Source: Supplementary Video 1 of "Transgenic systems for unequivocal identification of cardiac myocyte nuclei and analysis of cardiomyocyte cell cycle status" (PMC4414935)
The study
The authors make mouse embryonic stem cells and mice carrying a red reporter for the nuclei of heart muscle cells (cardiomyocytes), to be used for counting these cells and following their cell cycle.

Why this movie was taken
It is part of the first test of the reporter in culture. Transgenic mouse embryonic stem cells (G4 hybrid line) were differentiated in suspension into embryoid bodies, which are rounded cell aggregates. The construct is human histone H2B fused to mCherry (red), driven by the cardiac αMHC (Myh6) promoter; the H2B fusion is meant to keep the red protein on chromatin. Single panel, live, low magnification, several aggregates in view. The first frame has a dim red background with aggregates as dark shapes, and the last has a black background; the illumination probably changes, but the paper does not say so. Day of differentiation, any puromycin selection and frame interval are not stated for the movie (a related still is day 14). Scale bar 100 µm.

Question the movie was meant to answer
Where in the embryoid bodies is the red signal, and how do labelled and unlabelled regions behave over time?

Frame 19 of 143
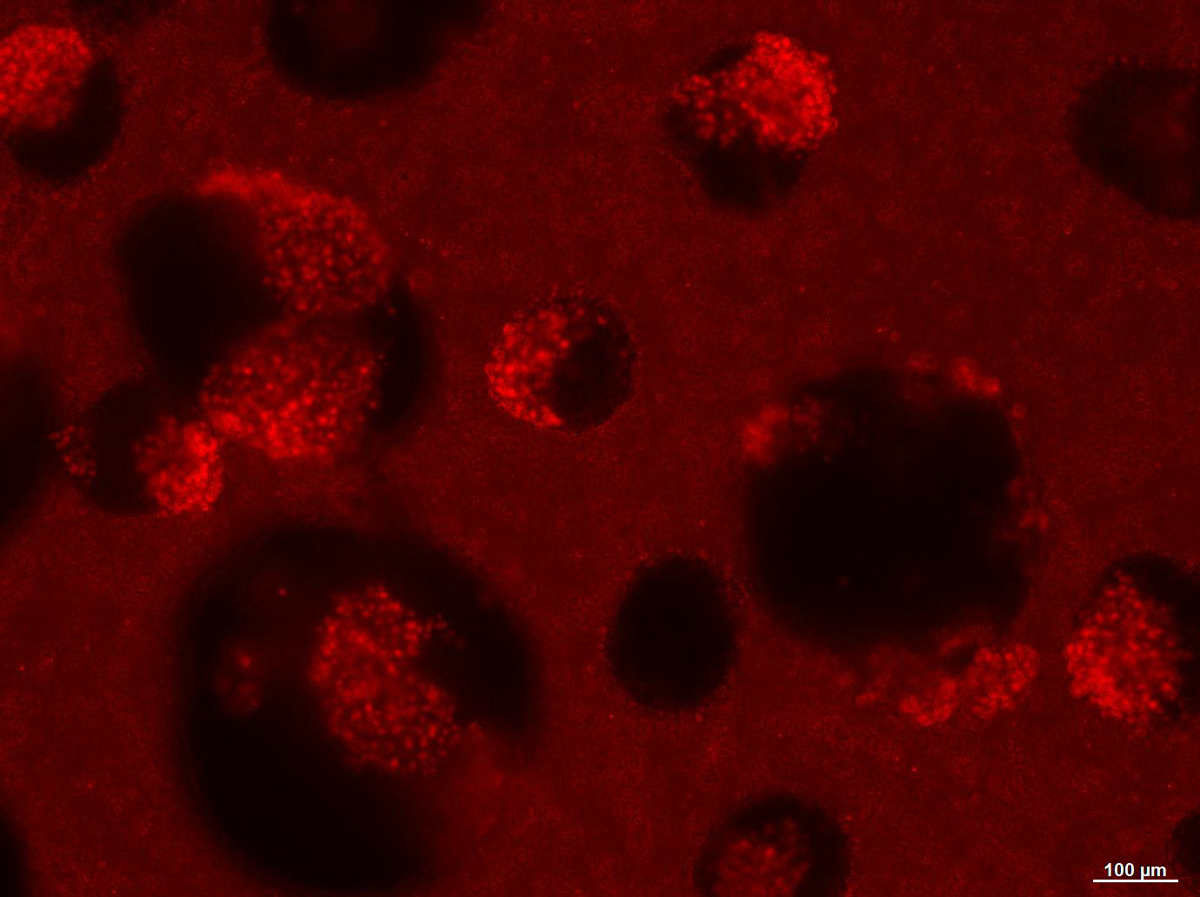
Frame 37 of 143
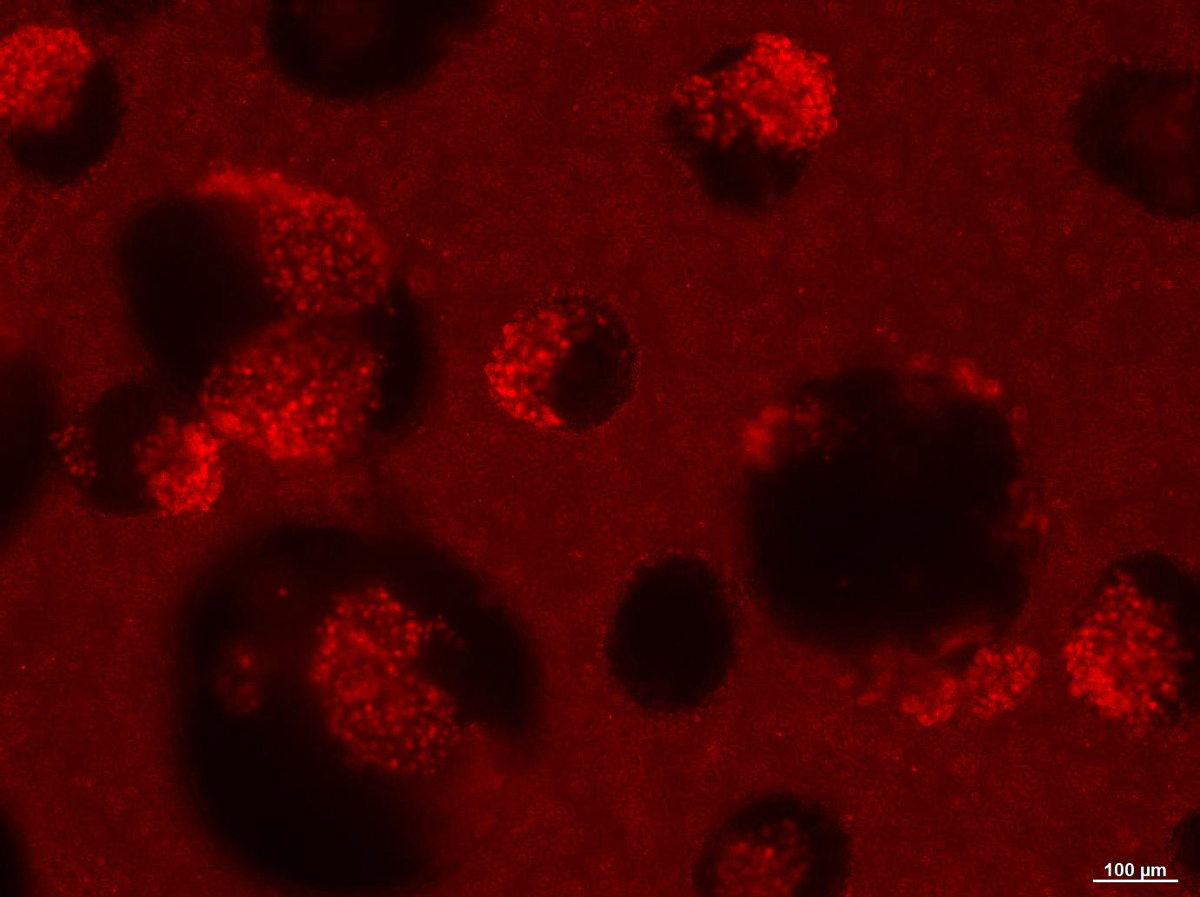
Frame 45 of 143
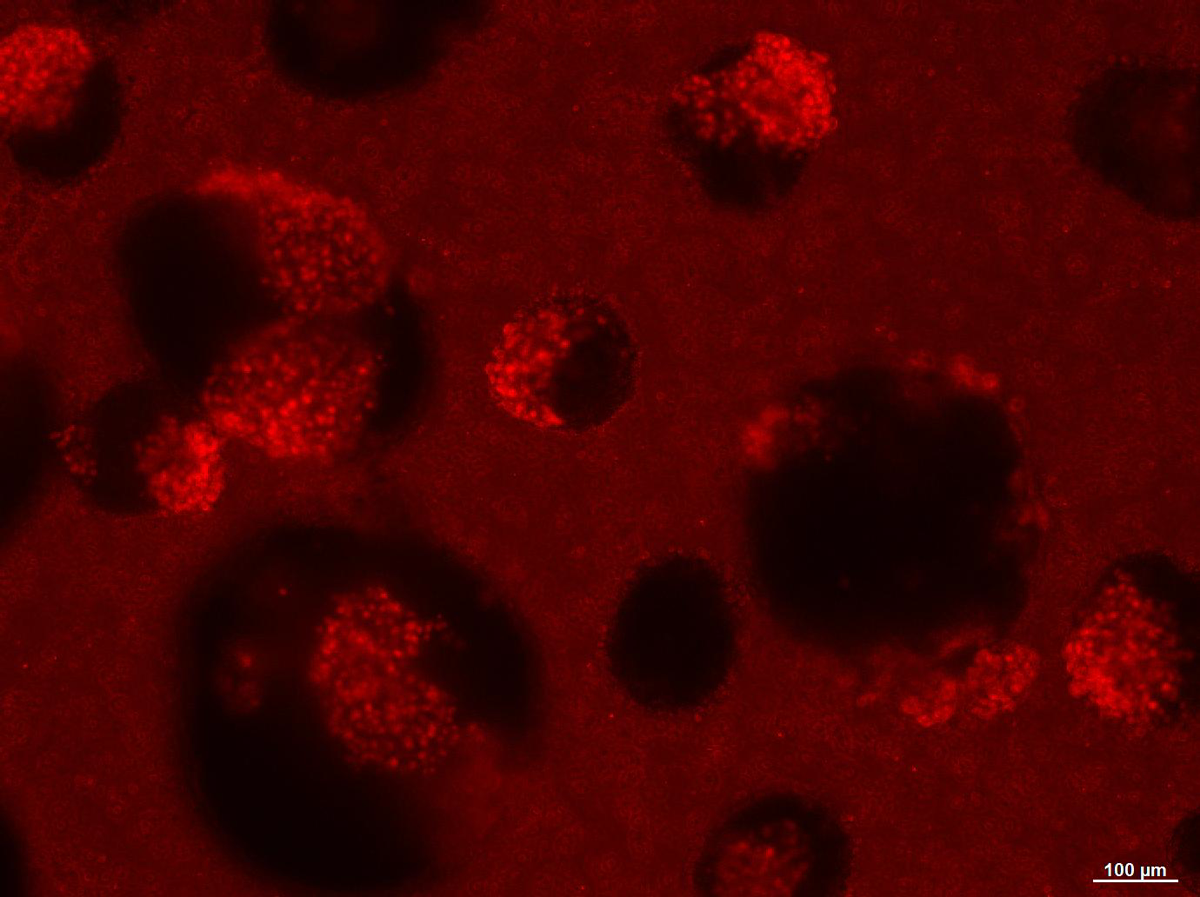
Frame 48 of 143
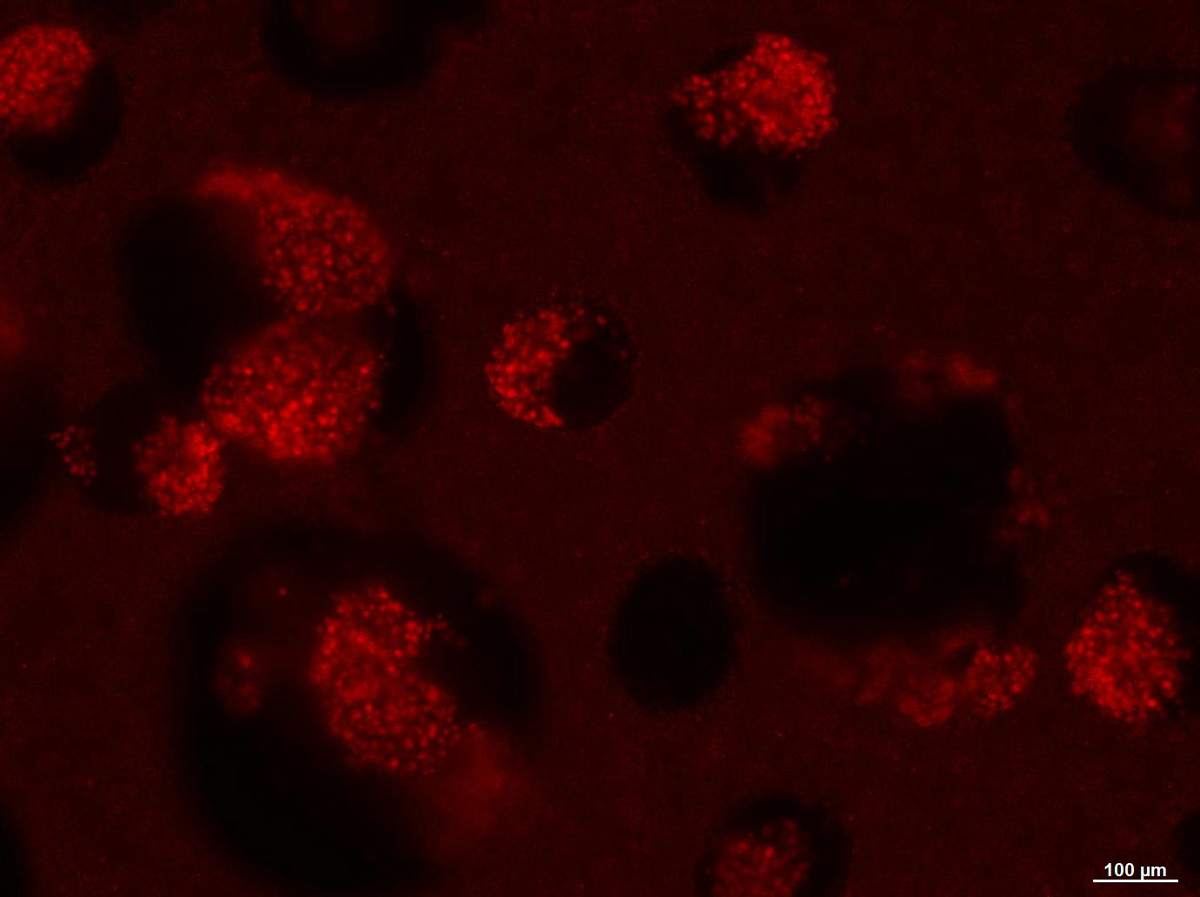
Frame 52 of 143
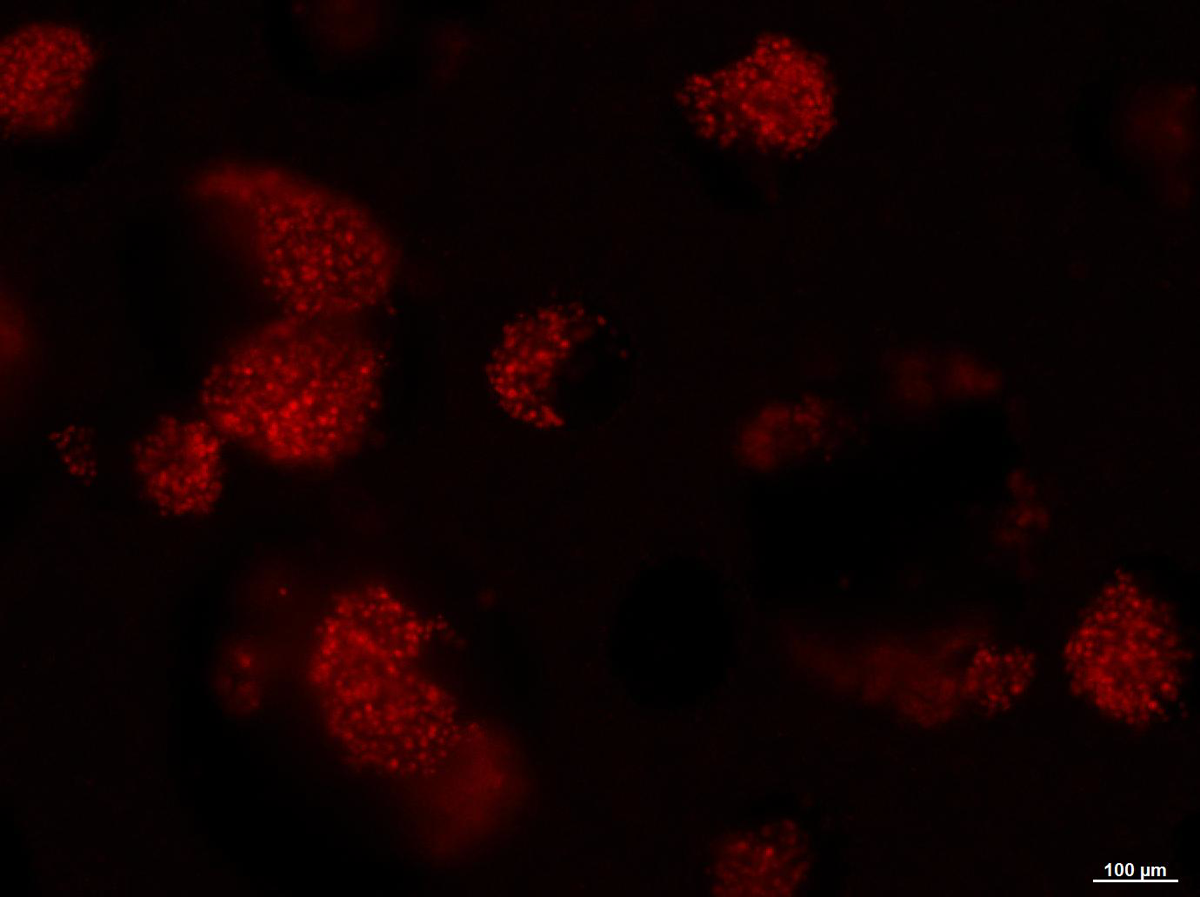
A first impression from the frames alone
A repeatable lead of two to three frames between opposite rim clusters suggests slow or interrupted conduction across mostly unlabelled tissue. Tracked beats put the opposite-side cluster ahead of the right-hand clusters at 59/62, 71/73 and 96/99. An earlier pair of rim pulls at 8 and 11 may be the same sequence. The lag stays at about two to three frames while the cycle is about 12 frames, so it takes roughly a fifth of a cycle over what the scale bar suggests is a few hundred micrometres. Well-coupled heart muscle normally excites a patch that small in a tiny part of its cycle. Inference: excitation crosses by a sparse, tortuous or poorly coupled route, perhaps partly through non-cardiac cells, or one focus entrains a second one with a stable phase. An elastic wave through soft tissue is a third possibility. If real, the reporter pattern alone does not define the conducting tissue.

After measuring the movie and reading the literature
Heart-cell patches beat together with a varying lag
In one ball of stem-cell-derived tissue, a patch of heart cells contracted about two to five video frames before the patches opposite on 9 of 10 scored beats and just after them on the last, while a third rhythm in the same ball ran at about half the rate, which suggests separate, loosely linked beating patches, although electrical linkage was not measured.

No calcium or voltage was recorded and no coupling was blocked, so how these patches are linked is untested. What follows is motion in one embryoid body.

Heart muscle patches in such a body can form one conducting sheet or several beaters. The first reader saw one patch lead those opposite by two to three frames and proposed slow conduction. I tracked each cluster with a method that recovered a known shift. The upper-left patch contracted first on 9 of 10 scored beats, by 2.0 to 4.6 frames, and 0.8 frame after its partner on the last. The lead is real but not fixed. The reader named varying lag or changed sign as the refutation of a stable delay; the lag varies, and the sign changes once.

The size of the lag is unusual for this field. In two neighbouring aggregates, patches somewhat closer together contract within 0.1 to 0.6 frame, with scatter of 0.06 to 0.15.

A third movement, on the upper and right rim, recurs about every 19 to 23 frames against about 12. Over its six scored beats its phase is spread across both faster cycles, while the two faster patches hold a concentrated phase. Six beats cannot exclude weak coupling. One of the reader's examples, frame 59, mixes this movement with the leader's.

Shuffled or resampled intervals give a lag this tight in 2 to 4% of trials, and in 0.05% if the last beat is left out. Some link is therefore likely. Against simple following, the leader's intervals are twice as variable. A small rim pull comes before 9 of 10 follower beats in the clearest box, including the reversed beat, but there it is weakest, and a faint leader movement at frame 131 remains possible. That beat hints, without proving, that the follower can fire unaided. Passive tugging could also have shifted the leader's last peak.

Loose one-to-one linkage of separate foci is my best account at about even odds. One-way conduction with variable delay, an unseen common driver and chance similarity remain open; a travelling elastic wave is unlikely.

The paper uses the video to place the reporter in beating areas, and Fig. 1 shows separate patches in one body. The nearest work opened has fibroblast-bridged muscle networks that lose and regain synchrony. What is left as new is one instance in one embryoid body. All three other movies show dividing or binucleating cells and cannot test it. Without a frame interval no speed can be given.

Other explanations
(1) One-way slow conduction UL to A with variable delay, 22%. For: order on 9 of 10 beats; first-nine SD 0.74. Against: -0.8 on the last beat; range 2.0-4.6 otherwise, against SD 0.06-0.15 in control aggregates. Longer UL interval goes with shorter lag (r about -0.8), as in recovery-dependent delay, but this follows partly by construction.
(2) Unseen common driver, with UL usually reached first, 13%. For: rim pull before A on 9 of 10 beats, also on the reversed beat. Against: no driver site seen; the pull may be A's own first phase.
(3) UL and A unlinked with similar rates by chance, 10%. For: 10 beats, slip on the last. Against: nulls 1.3-3.9% over all ten.
(4) Elastic wave or recoil, 2%. Against: A moves the right rim 6.0-7.8 px, against 1.7-3.4 px for UL (different clusters and optical depth); soft tissue transmits displacement much faster (established knowledge). Stretch-triggered entrainment stays inside the best account.
(5) Tracking, focus or light artefact, 3%. Against: lag is seen in both light states. Partly for: UL is pulled passively at A beats (0.2-1.8 px), which could shift a UL peak that nearly coincides, such as the last.

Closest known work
Nearest: PMC3123623 (passages opened). Two cardiomyocyte networks joined by fibroblasts synchronise, conduct more slowly (0.7-6 ms through one fibroblast, 11 ms through two), and intermittently lose and regain synchrony. Same: loose synchrony between muscle patches. Differs: designed 2D chip with electrical recording. Left as new: only an instance in one reporter-marked EB, with a varying lag and a third rhythm alongside.
PMC8313529 (passages opened): two spheroids of different rates synchronise, irregularly, by mechanical contact; human, compressed.
PMC5339708 (passages opened): hESC-cardiomyocyte sheets conduct at about 35-120 mm/s, so 300 um takes roughly 3-9 ms (my arithmetic); monolayer.
PMC8633008 (passages opened): video motion analysis of beating areas in mouse EBs; no inter-cluster lag in the passages read.
PMC8178324: opening of abstract only, synchrony in cardiomyocyte clusters.
No retrieved title or opening described beat-by-beat lag between clusters in one EB; open-licence literature only.

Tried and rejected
A check: sign error, replaced in a check. Three-template unmixing gave an event near 131.7 and only positive lags in the beats it resolved; local tracking put UL's movement at 134.4, so that event was assigned to the rim pull, an assignment resting on one beat. An earlier statement that this pull precedes every A beat was wrong: 9 of 10 in one box, fewer beyond 2 noise SD in the others. B beats lengthening UL intervals (13.9 against 10.7 frames, 4 against 4): random-phase trains match it 17% of the time, not claimed. Lag against preceding interval: partly built in, not claimed. Conduction speed: frame interval unknown, not computed.

